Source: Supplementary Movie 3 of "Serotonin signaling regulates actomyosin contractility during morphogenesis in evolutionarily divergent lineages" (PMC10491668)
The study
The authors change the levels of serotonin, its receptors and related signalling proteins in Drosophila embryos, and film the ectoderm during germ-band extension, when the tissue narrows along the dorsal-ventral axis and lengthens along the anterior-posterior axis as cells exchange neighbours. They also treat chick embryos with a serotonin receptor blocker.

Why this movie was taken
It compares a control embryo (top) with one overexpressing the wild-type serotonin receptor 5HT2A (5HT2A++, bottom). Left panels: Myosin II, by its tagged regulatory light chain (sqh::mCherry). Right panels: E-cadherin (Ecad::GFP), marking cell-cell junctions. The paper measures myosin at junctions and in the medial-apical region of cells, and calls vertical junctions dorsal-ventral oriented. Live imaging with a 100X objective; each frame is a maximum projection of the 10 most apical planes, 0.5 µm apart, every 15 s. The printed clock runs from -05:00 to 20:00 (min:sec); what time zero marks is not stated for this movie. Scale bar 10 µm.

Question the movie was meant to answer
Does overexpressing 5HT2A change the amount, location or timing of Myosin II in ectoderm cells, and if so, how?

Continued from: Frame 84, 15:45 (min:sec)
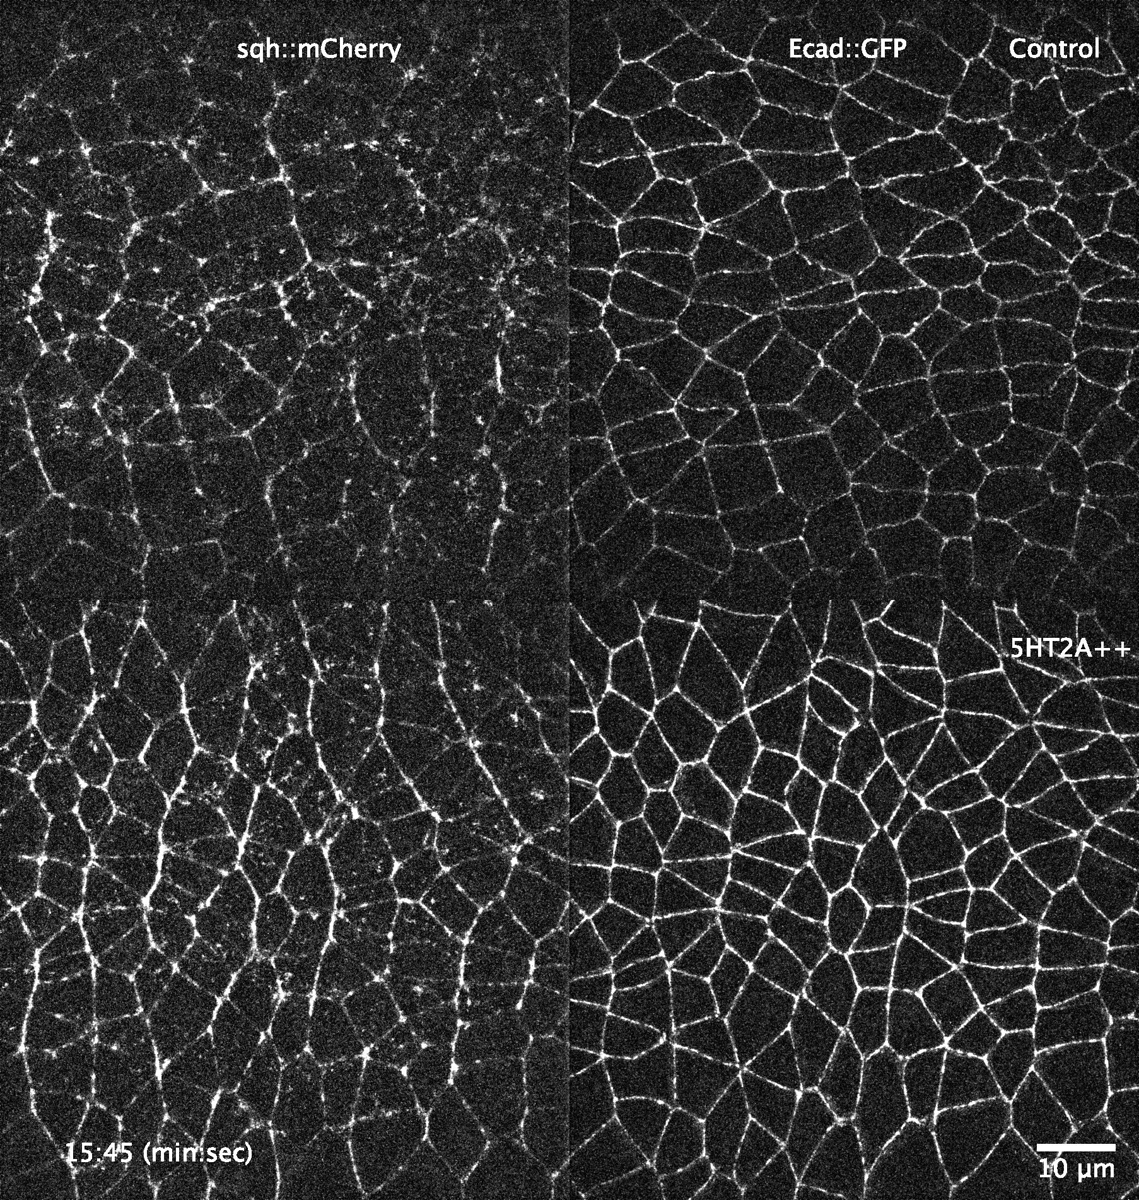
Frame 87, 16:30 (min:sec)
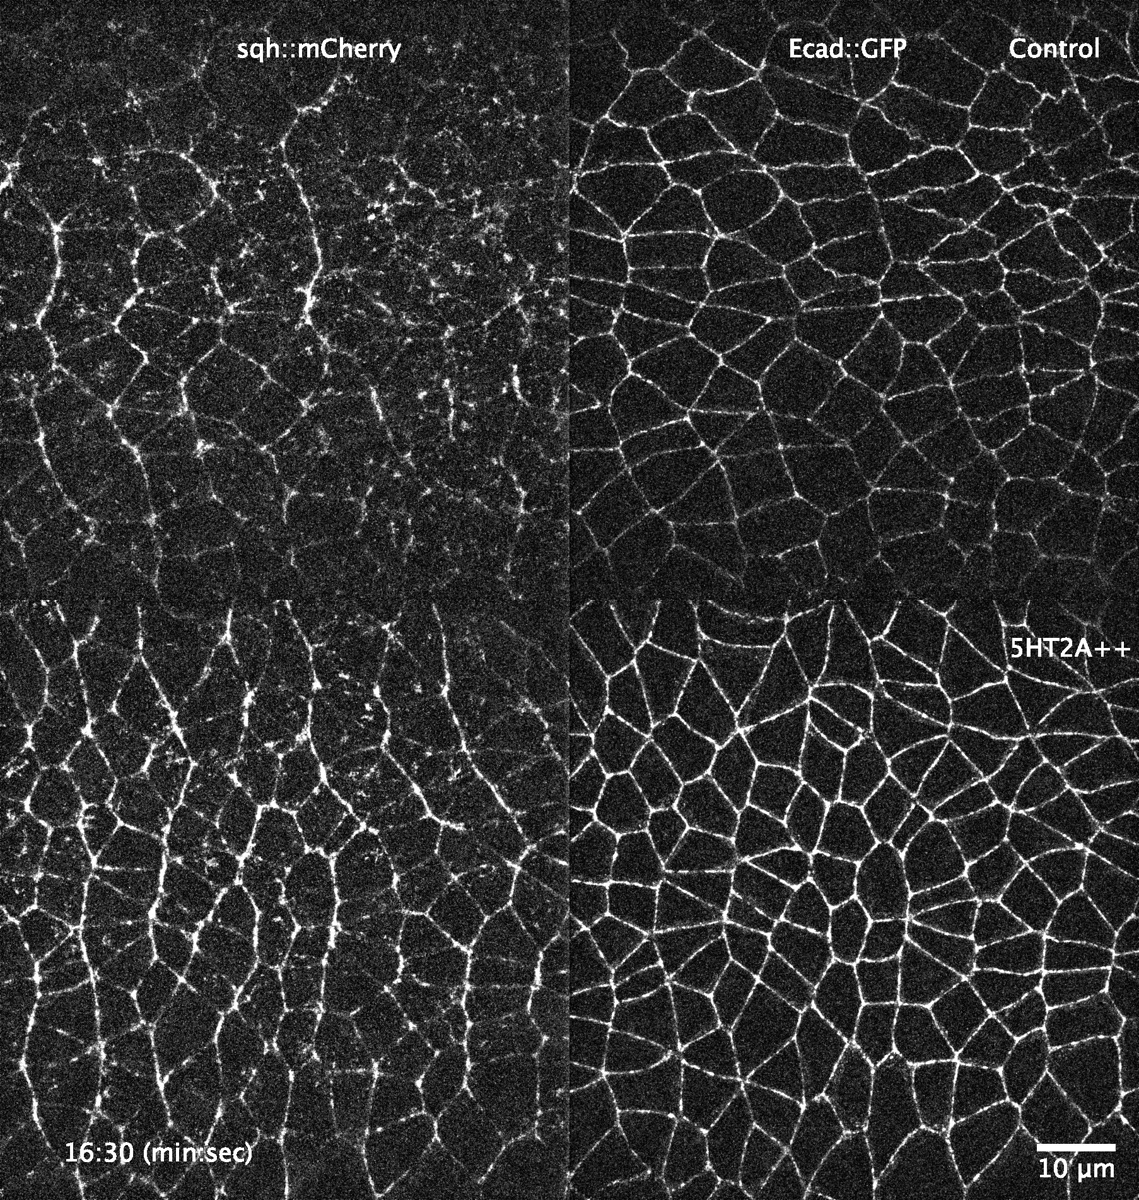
The control ectoderm is concentrating Myosin II into a long vertical line while its medial-apical cycle continues. Short sqh::mCherry segments in the dorsal half joined by 16:30 into a smooth line several cells long, and a line farther along the sheet also became more continuous. Multicellular cables are therefore not unique to 5HT2A++. Clusters gathered over the dorsal apices beside the first line around 16:00 to 16:15 and persist, while E-cadherin contacts there look crinkled, consistent with slack membrane where apices contract and junctions carry little myosin.

The 5HT2A++ sheet keeps more numerous cables across the whole field. Medial puncta spread among them until about 16:15, then retreated to a few patches, and some cable stretches thinned as others joined. The small cell flanked by the central cable did not lengthen further, so its earlier elongation was not a sustained response. The transverse contact that opened around 15:15 to 15:45 grew by 16:30, completing that exchange. The excess thus remains junctional while cells do intercalate, though not demonstrably faster than in the control.

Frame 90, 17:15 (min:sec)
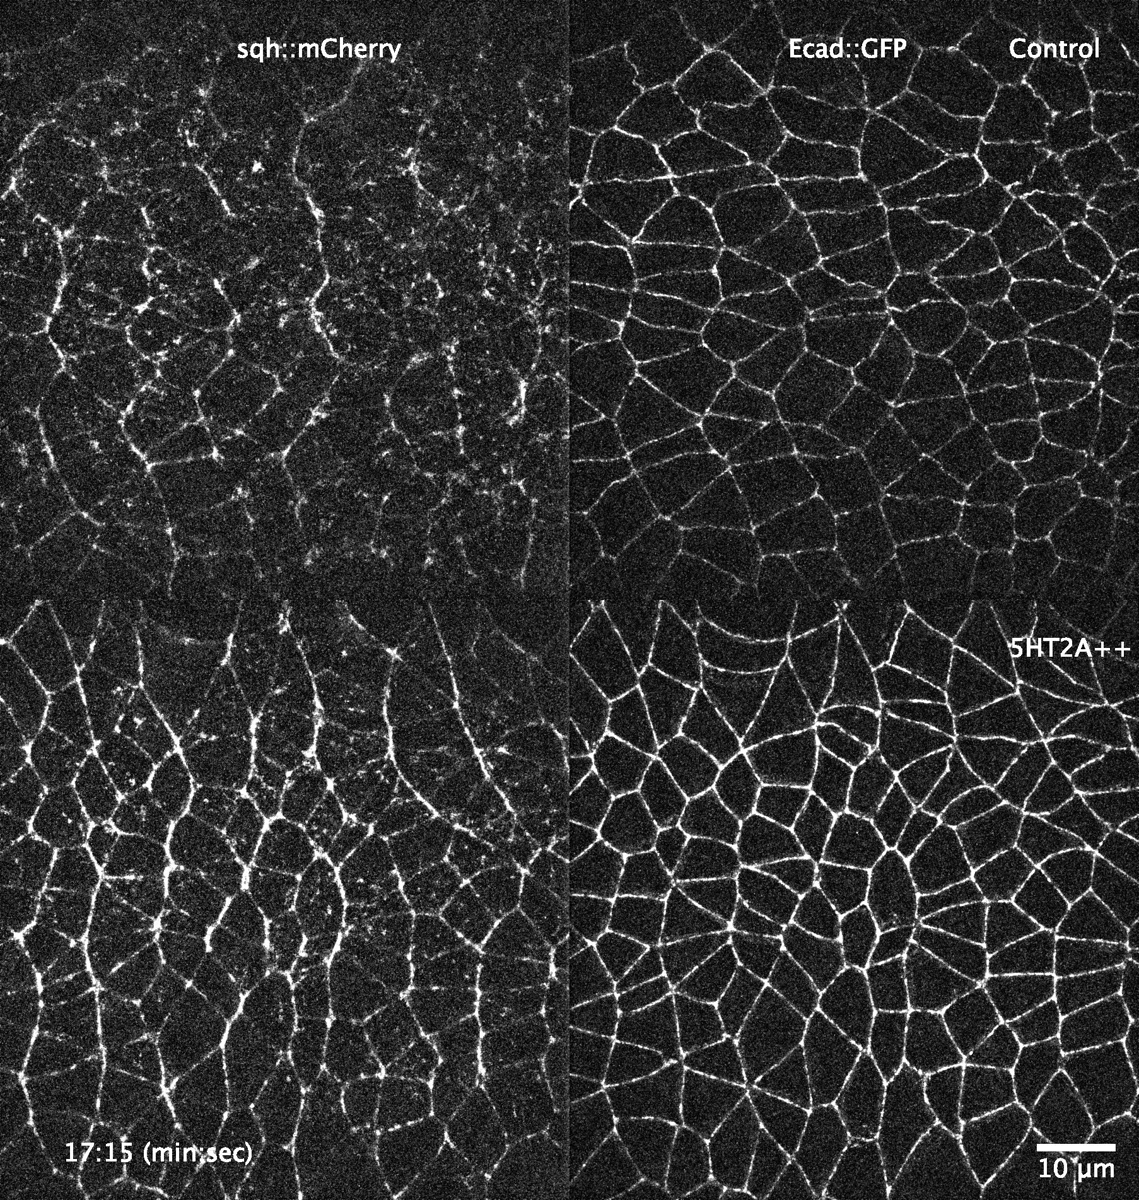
The 5HT2A++ ectoderm keeps reinforcing parts of its cable network while medial Myosin II cycles through it, and the control is sliding back toward a medial-rich state. In 5HT2A++, several sqh::mCherry stretches among the compact cells condensed into short, thick lines, while others beside them thinned. The cables are therefore probably renewed junction by junction rather than as single units. Medial clusters were most obvious between the central cables at 16:45, then receded to a few apices, one of which still holds a dense group.

The control's long line persisted, but its upper part dimmed. Fine puncta spread to apices across more of the sheet, so the consolidation noted at 16:30 was only partly maintained. Transverse contacts also gained some myosin in both tissues, which suggests incomplete polarity or junctions turning.

Both sheets moved only about 1 µm along the anterior-posterior axis, so the control's faster displacement has lapsed. Rearrangement has not stopped: in each sheet a four-way vertex is just opening into a short transverse contact, so slow axial flow does not mean absent exchange.

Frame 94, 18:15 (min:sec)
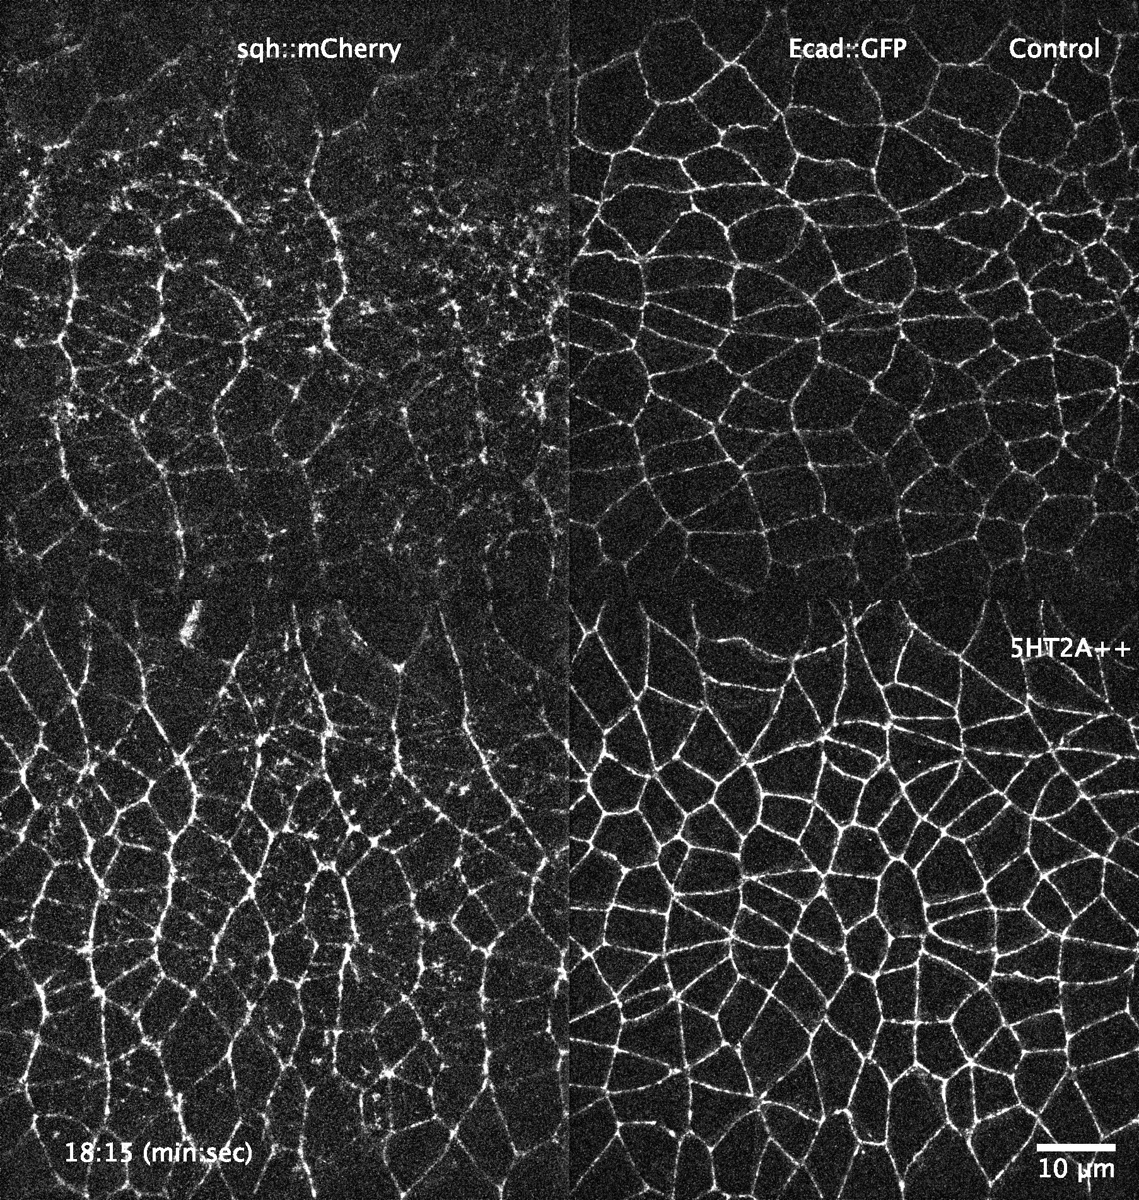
A cell at the dorsal edge of the 5HT2A++ ectoderm begins cytokinesis. It had rounded up and carried little myosin; sqh::mCherry then gathered along one side from about 17:15 to 17:45 and snapped into a dense dorsal-ventral band by 18:00, with E-cadherin starting to indent where the band meets the cell edge. The band is a contractile ring, so this cell is dividing along the anterior-posterior axis. In other work, the dorsal, non-neural ectoderm divides early and with a mild bias to that axis (PMC11165716).

The rest of the 5HT2A++ sheet keeps its many cables through another round of medial puncta, most widespread among compact cells from 17:45, so the excess remains mainly junctional.

The control splits into two regimes. Some cells rebuild vertical cables, where a small loop beside a junction tightened into a nearly continuous line by 18:00, perhaps medial myosin joining it. Farther along the anterior-posterior axis, clusters thickened over crinkled E-cadherin contacts and a vertical line broke into foci. The control drifted about 2 µm, more than 5HT2A++, and transverse contacts opened recently in both sheets lengthened.

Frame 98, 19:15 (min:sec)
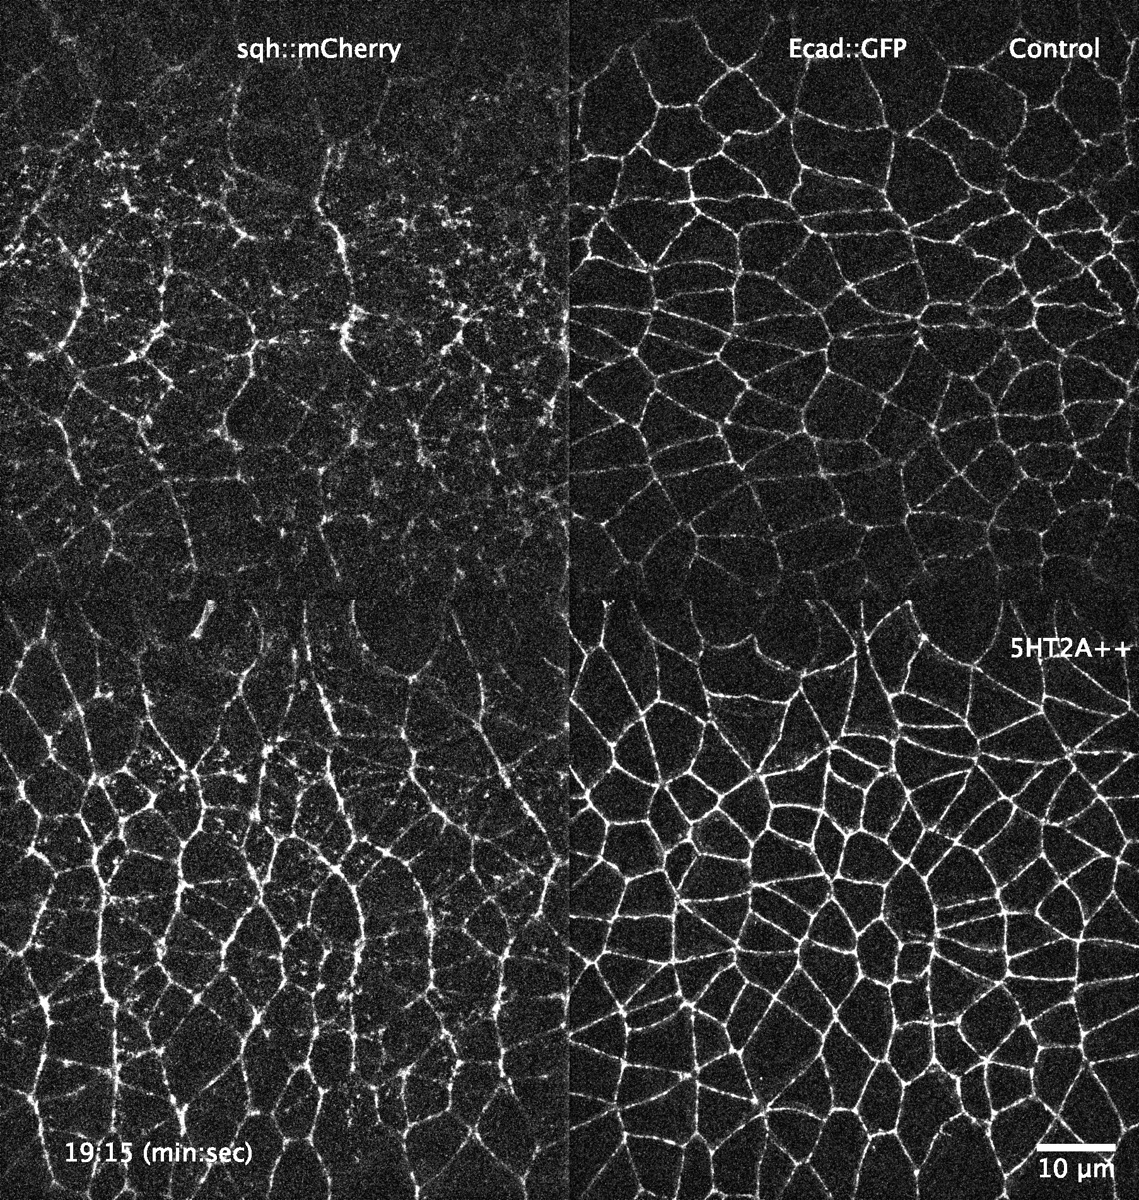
The control ectoderm loses part of the cable rebuilding seen at 18:15 as medial-apical Myosin II assembly spreads through it. sqh::mCherry puncta became more widespread by 18:30 to 18:45, and lines that had been rebuilding are now shorter, separated segments. One vertical line persisted and thickened at one end into a dense focus. Farther along the sheet, clusters gathered into a branching patch over contacts that E-cadherin shows still crinkled, so the two regimes are less distinct.

The 5HT2A++ ectoderm also had widespread puncta around 18:30 to 18:45, but these had thinned to patches by 19:15, while its cables held. A beaded line beside the central cable became a smooth arc over several cells. Similar medial rounds thus leave the control cables fragmented but the 5HT2A++ cables largely intact, which suggests greater junctional retention or faster reloading, with focus and staging as caveats.

In the dividing dorsal 5HT2A++ cell, the cytokinetic ring is pulling the E-cadherin junction inward as a deepening notch, and the ring itself narrows. Both sheets drifted about 1 to 2 µm, and a transverse contact that opened near 17:15 has lengthened in each, completing those exchanges.

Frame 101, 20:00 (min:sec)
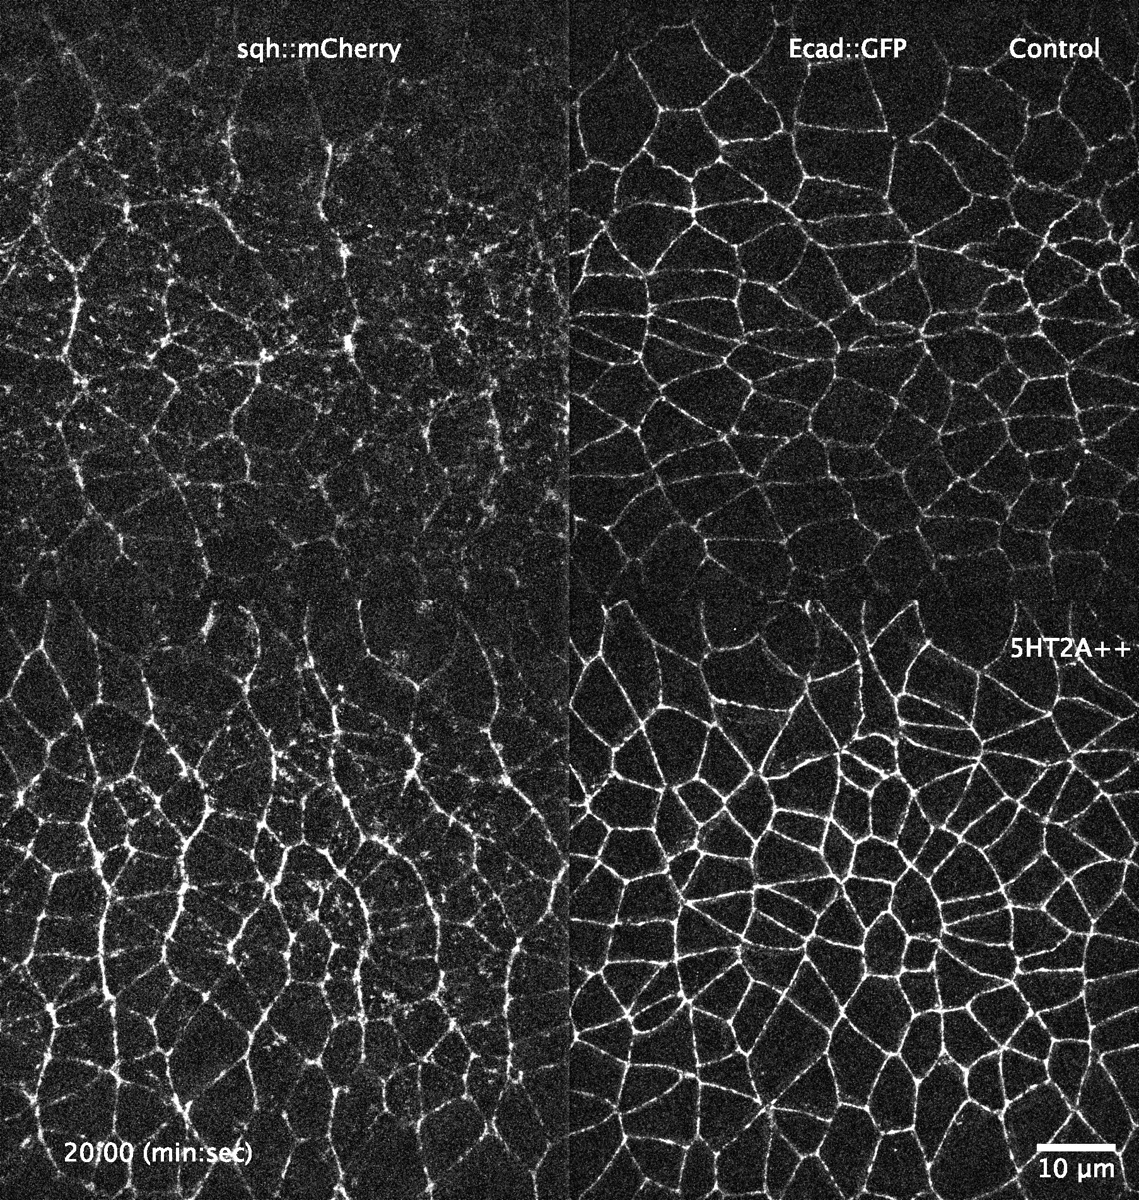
The 5HT2A++ ectoderm ends the movie reinforcing its vertical cables as Myosin II clears from some apices and appears in others. sqh::mCherry clusters near the stretched cells were densest at 19:30 and mostly gone by 20:00, while the adjacent cable became thicker and more continuous. Transfer from apex to junction would fit, but no cluster can be traced into the cable. At the dorsal edge the cytokinetic ring shrinks further as its notch deepens. The control also renews its myosin: its branching apical patch dispersed by 19:45 as a nearby vertical line formed, then became beaded again. Its dorsal cells have enlarged and carry little apical myosin, probably rounding for mitosis.

Over the whole movie, extra 5HT2A coincides with more, and more persistent, junctional myosin from about 02:00 onward, still mainly vertical, without a comparable lasting gain in the central apex. Stronger Rho1–Rok signalling is a probable cause, not measured here. Both sheets completed many neighbour exchanges, but most of the control's came several minutes earlier, so extra myosin did not visibly speed intercalation. One embryo per genotype, with staging and focus differences, cannot settle timing.

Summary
The ectoderm extends by pulling on E-cadherin junctions with actomyosin. In known work, Rho1 and Rok activate Myosin II in pulsing medial-apical networks and on vertical junctions, whose shrinkage drives neighbour exchange. At -05:00 both sheets held little myosin, the 5HT2A++ sheet least, and its cells near one margin were stretched dorsoventrally. By -01:45 vertical myosin lines had formed in both. The 5HT2A++ sheet caught up around 01:30, exceeded the control from about 02:00, and by 06:00 to 07:15 had supracellular cables across the field. These lasted to 20:00, with individual stretches thinning and re-forming. Medial myosin came and went in both sheets, and the control's junctional lines often fragmented during its medial rounds. Vertical junctions shrank to four-way vertices and reopened as transverse contacts in both: about twenty such exchanges could be followed in the control, most opening from 02:00 to 06:30, and at least a dozen in 5HT2A++, from about 06:30 onward. Both sheets slid more than 50 µm ventrally, so the cells in view changed; axially the control moved about 55 µm and 5HT2A++ about 18 µm. From 18:00 a dorsal 5HT2A++ cell formed a cytokinetic ring and began dividing.

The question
Partly answered. The 5HT2A++ ectoderm has more Myosin II at junctions, in brighter, more numerous and more persistent cables; 07:15, 12:00, 15:45 and 20:00 show this best. In the last five minutes its vertical junctions exceed the apical signal by about 1.6 times as much as the control's, and exceed transverse junctions more clearly, so polarity is kept and if anything strengthened, although oblique and transverse contacts gain some myosin too. In the central apex, away from junctions, myosin puncta end at similar levels in both. A companion pair in the same paper repeats the junctional gain without a medial one, and a companion Rho1-GTP sensor movie shows brighter signal in 5HT2A++ than in its control, mainly along junctions. Timing is unresolved: the 5HT2A++ sheet starts lower and rises and intercalates later, as a younger embryo would. One embryo per genotype and possible focus differences prevent a firm estimate of amount.

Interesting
1. Control E-cadherin contacts crinkle where medial clusters are dense (12:45, 18:15), whereas most 5HT2A++ contacts stay straight; measured waviness is about half as great in the wavier contacts. Extra junctional myosin may keep contacts taut during medial contraction, but late in the movie compression by enlarging, probably mitotic dorsal neighbours could also buckle them; such compression is known in this tissue (PMC11165716). Fairly sure of the shapes, unsure of the cause. Laser ablation of matched junctions, with contact tortuosity measured against medial myosin, would test it.

2. E-cadherin becomes brighter in 5HT2A++ (compare 07:15 and 20:00 with -05:00), ending well above the control. This is probably embryo or depth variation: in the companion pair the 5HT2A++ embryo is the dimmer one, and junctional myosin is reported to lower E-cadherin, while medial myosin raises it (PMC6258672). Low confidence in any receptor effect. Stage-matched full-depth stacks of many embryos would settle it.

3. More junctional myosin did not bring earlier exchange. Collapsed junctions waited roughly 3 min as four-way vertices before reopening in both sheets, so the 5HT2A++ delay seems to lie in onset, not in resolution. A younger stage, or cables resisting one another or the ventral pull, could explain this. Fairly sure of the order, unsure of rate, because many cells could not be followed. Stage-aligned tracking of many embryos, with optogenetic Rho1 activation on single junctions, would test it.

